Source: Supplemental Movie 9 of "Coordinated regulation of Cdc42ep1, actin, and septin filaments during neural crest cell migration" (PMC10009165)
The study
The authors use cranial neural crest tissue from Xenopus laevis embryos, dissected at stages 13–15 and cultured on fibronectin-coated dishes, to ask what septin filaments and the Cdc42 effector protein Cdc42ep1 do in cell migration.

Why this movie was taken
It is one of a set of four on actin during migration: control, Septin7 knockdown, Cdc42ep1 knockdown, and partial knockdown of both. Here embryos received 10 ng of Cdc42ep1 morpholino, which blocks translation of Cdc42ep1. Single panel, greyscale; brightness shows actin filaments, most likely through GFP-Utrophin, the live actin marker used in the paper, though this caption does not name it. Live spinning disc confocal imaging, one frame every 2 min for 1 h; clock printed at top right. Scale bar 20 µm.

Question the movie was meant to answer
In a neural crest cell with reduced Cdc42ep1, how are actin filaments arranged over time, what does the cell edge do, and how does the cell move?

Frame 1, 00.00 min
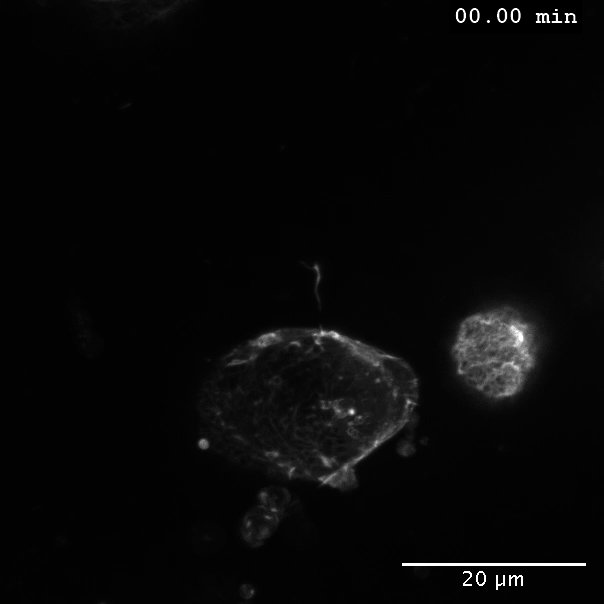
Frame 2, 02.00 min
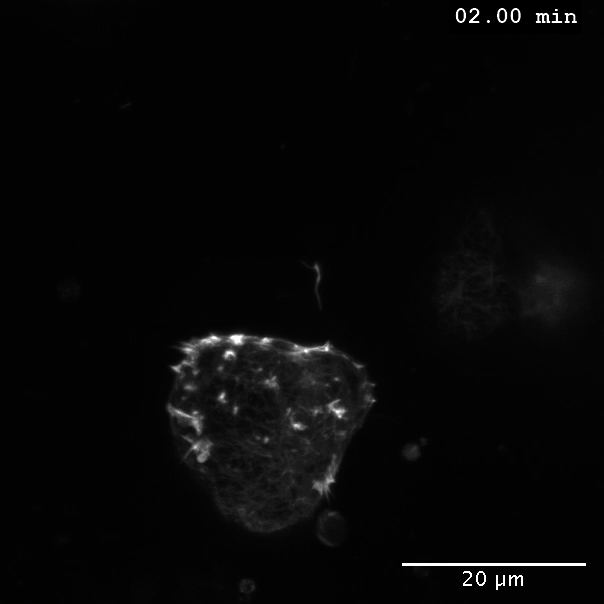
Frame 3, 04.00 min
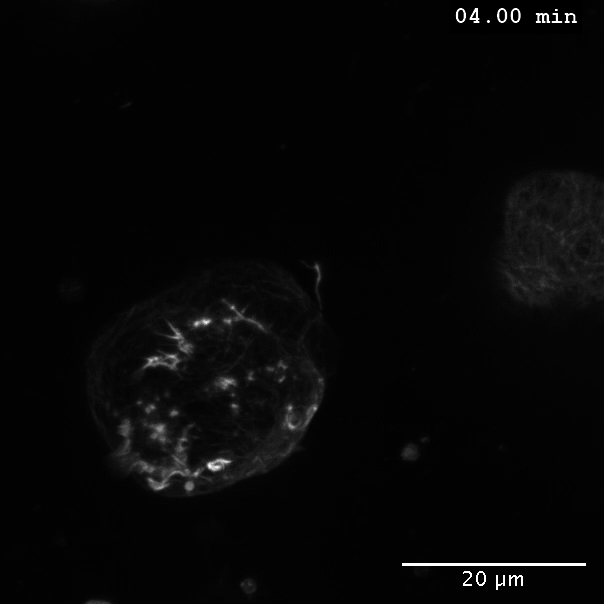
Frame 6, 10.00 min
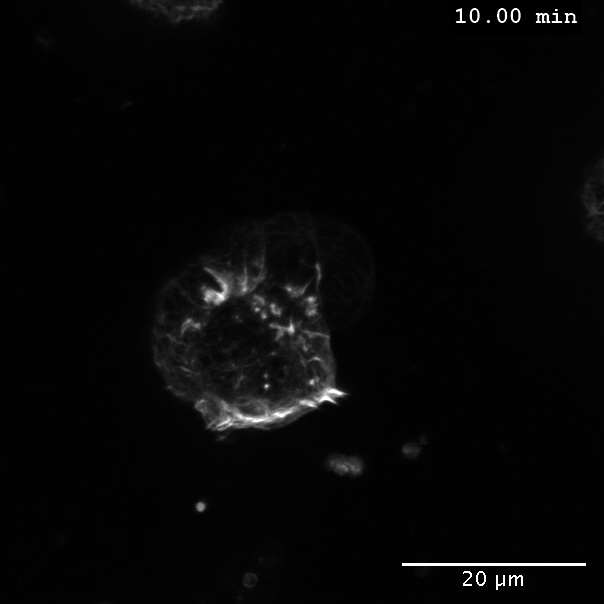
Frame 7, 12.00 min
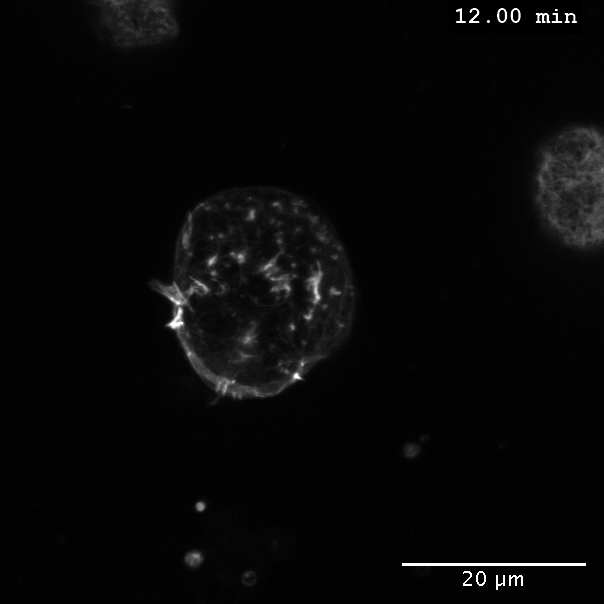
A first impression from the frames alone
One fixed fibre with a kinked side branch persists for an hour and gathers actin when the cell covers it. Seen: the fibre is bare at 0-2 min and partly or fully exposed at 18, 22 and 60 min, always within about 1 µm of the same place. The lobes covering it at 24 min leave it thin. When the dense cell body lies over it (28-46 min) it becomes a thicker, wavy or forked bundle, and at 58-60 min it is a shorter, hooked bundle that still has the side branch. Cables and knots elsewhere dissolve in 2-4 min. Inference: this may be more than a passive retraction fibre. A ridge, scratch or fibronectin fibril could bend the lower membrane and template actin at each crossing, or an old membrane-bound remnant could be re-engaged by adhesion receptors. Thickening under the dense body but not under thin lobes suggests that close ventral contact is needed. The maker of the original fibre was not seen.

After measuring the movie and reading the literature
Stuck actin fibre survives repeated cell crossings
In one movie, a single thin actin-containing fibre stuck to the dish outlasted an hour of a frog neural crest cell crawling over it and was bent into a hook, but whether the cell really builds extra actin along it is only weakly supported.

The tests that decide mechanism (membrane, adhesion, fibronectin and substrate imaging, and actin turnover) cannot be run on these files. The tests of actin gathering that could be run came out weak, so I narrow the claim.

What is seen: one thin branched fibre, about 5 µm long, lies on the dish already bright with the actin probe. One Cdc42ep1-knockdown cell crawls over and off it for an hour. Its signal when bare or under thin blebs hardly changes: 4247 at 0 min, 3871 at 24 and 3866 at 60 min. Its lower tail stays put, but from about 46 min the middle shifts about 1 µm and the tip shortens, leaving a hook, while fixed specks moved only 1-2 pixels. So it is persistent but not wholly fixed, and it gains no lasting actin.

Is actin gathered on it? Signal at the site is at least twice the bare value in 11 of 20 deeply covered frames and below that in 9, including 1.08 and 1.03 times at 34 and 40 min. Dense cover alone is not enough. The amount is ordinary for a cell whose underside is full of knots: 0 of 20 frames exceed 95% of other places in a check, and 1 of 20 along a fixed path, with the pooled test at p 0.34. My first shape test was inflated by imperfect subtraction. With the fibre implanted at random places as a fair control, 0 of 20 frames are significant singly. The 11 strong frames pooled give 0.50 against 0.35, p 0.015, while the 9 weaker frames show nothing. Successive frames are not independent and the strong ones were selected, so this p is optimistic; the test's power was also limited. By eye the bundle follows the fibre at 12, 36 and 42 min. Fibre-specific assembly is about even odds against chance overlap with knots.

The bending argues against a scratch or rigid ridge. I infer a locally anchored cell remnant, such as a pinched-off retraction fibre; its making was not filmed.

No equivalent crossing was found in 3 other actin movies, so no treatment effect can be claimed. The paper prints frames where the fibre is faintly visible (Figure 6, 2' and 8') and the passages read do not discuss it; Image3.TIF shows other, fixed cells. The nearest opened work describes fibroblast tracks gripped and engulfed by other cells; those tracks lack filamentous actin and vanish, whereas this one carries actin signal and survives. That one contrast is all that is left as new.

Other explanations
(a) Mobile ventral actin knots passing over or gathering near the fibre by chance: about 0.4 as the main cause of the brightening. For: amount ordinary, 0 of 20 single-frame shape tests significant, knots crowd the site at 50-54 min. Against: pooled shape match in strong frames, and visible alignment at 12, 36 and 42 min.
(b) Scratch, ridge or rigid fibronectin fibril as template: about 0.1. For: actin following ridges is known. Against: the object is bright while bare and bends by about 1 µm. A soft matrix fibril coated with remnant is not excluded.
(c) Focus, bleed-through or display scaling: about 0.05. For: single plane, compressed 8-bit movie. Against: brightness is near bare level under thin lobes and under the body at 34 and 40 min; specks stable.
(d) Partial uptake of the fibre by the cell: about 0.05. For: shorter fibre, dimmer tail and branch at the end. Against: total signal falls only about 10%.

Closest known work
Nearest: PMC10431708 (opened at passages): fibroblast membrane tracks, derived from retraction fibres and anchored by integrin, are gripped, pinched and partly engulfed by cancer cells with help from actin. Same: an anchored remnant altered by a cell above it. Differs: those tracks lack filamentous actin and disappear under the cells; here the remnant carries actin-probe signal and survives an hour.
PMC9092214 (opened at passages): nanoridges guide actin waves. Differs: rigid fabricated ridges, neutrophil-like cells.
Found by search, not opened: PMC8257581, PMC11473597, PMC3206032, PMC10497540, PMC3022777.
What is left as new: one example of an actin-bearing fibre that persists and is bent during repeated crossings by a neural crest cell.

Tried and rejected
Strict fibre mask covered only the bright upper 2.5 µm; tail values void. First drift scripts failed or used wrong coordinates; redone in a check. Fixed-path brightness: no excess over random (p 0.34), partly because the fibre had bent away by 48 min. First shape null was unfair because it had no fibre to subtract; replaced by the implant test, which cut the effect. Site persistence r 0.47-0.60 against about 0 at 28-40 min contains the fibre itself, so it is not evidence of templating; at 42-58 min, when knots moved less, the site fell to r 0.03 at 10-min lag. Three more literature searches gave no closer case.

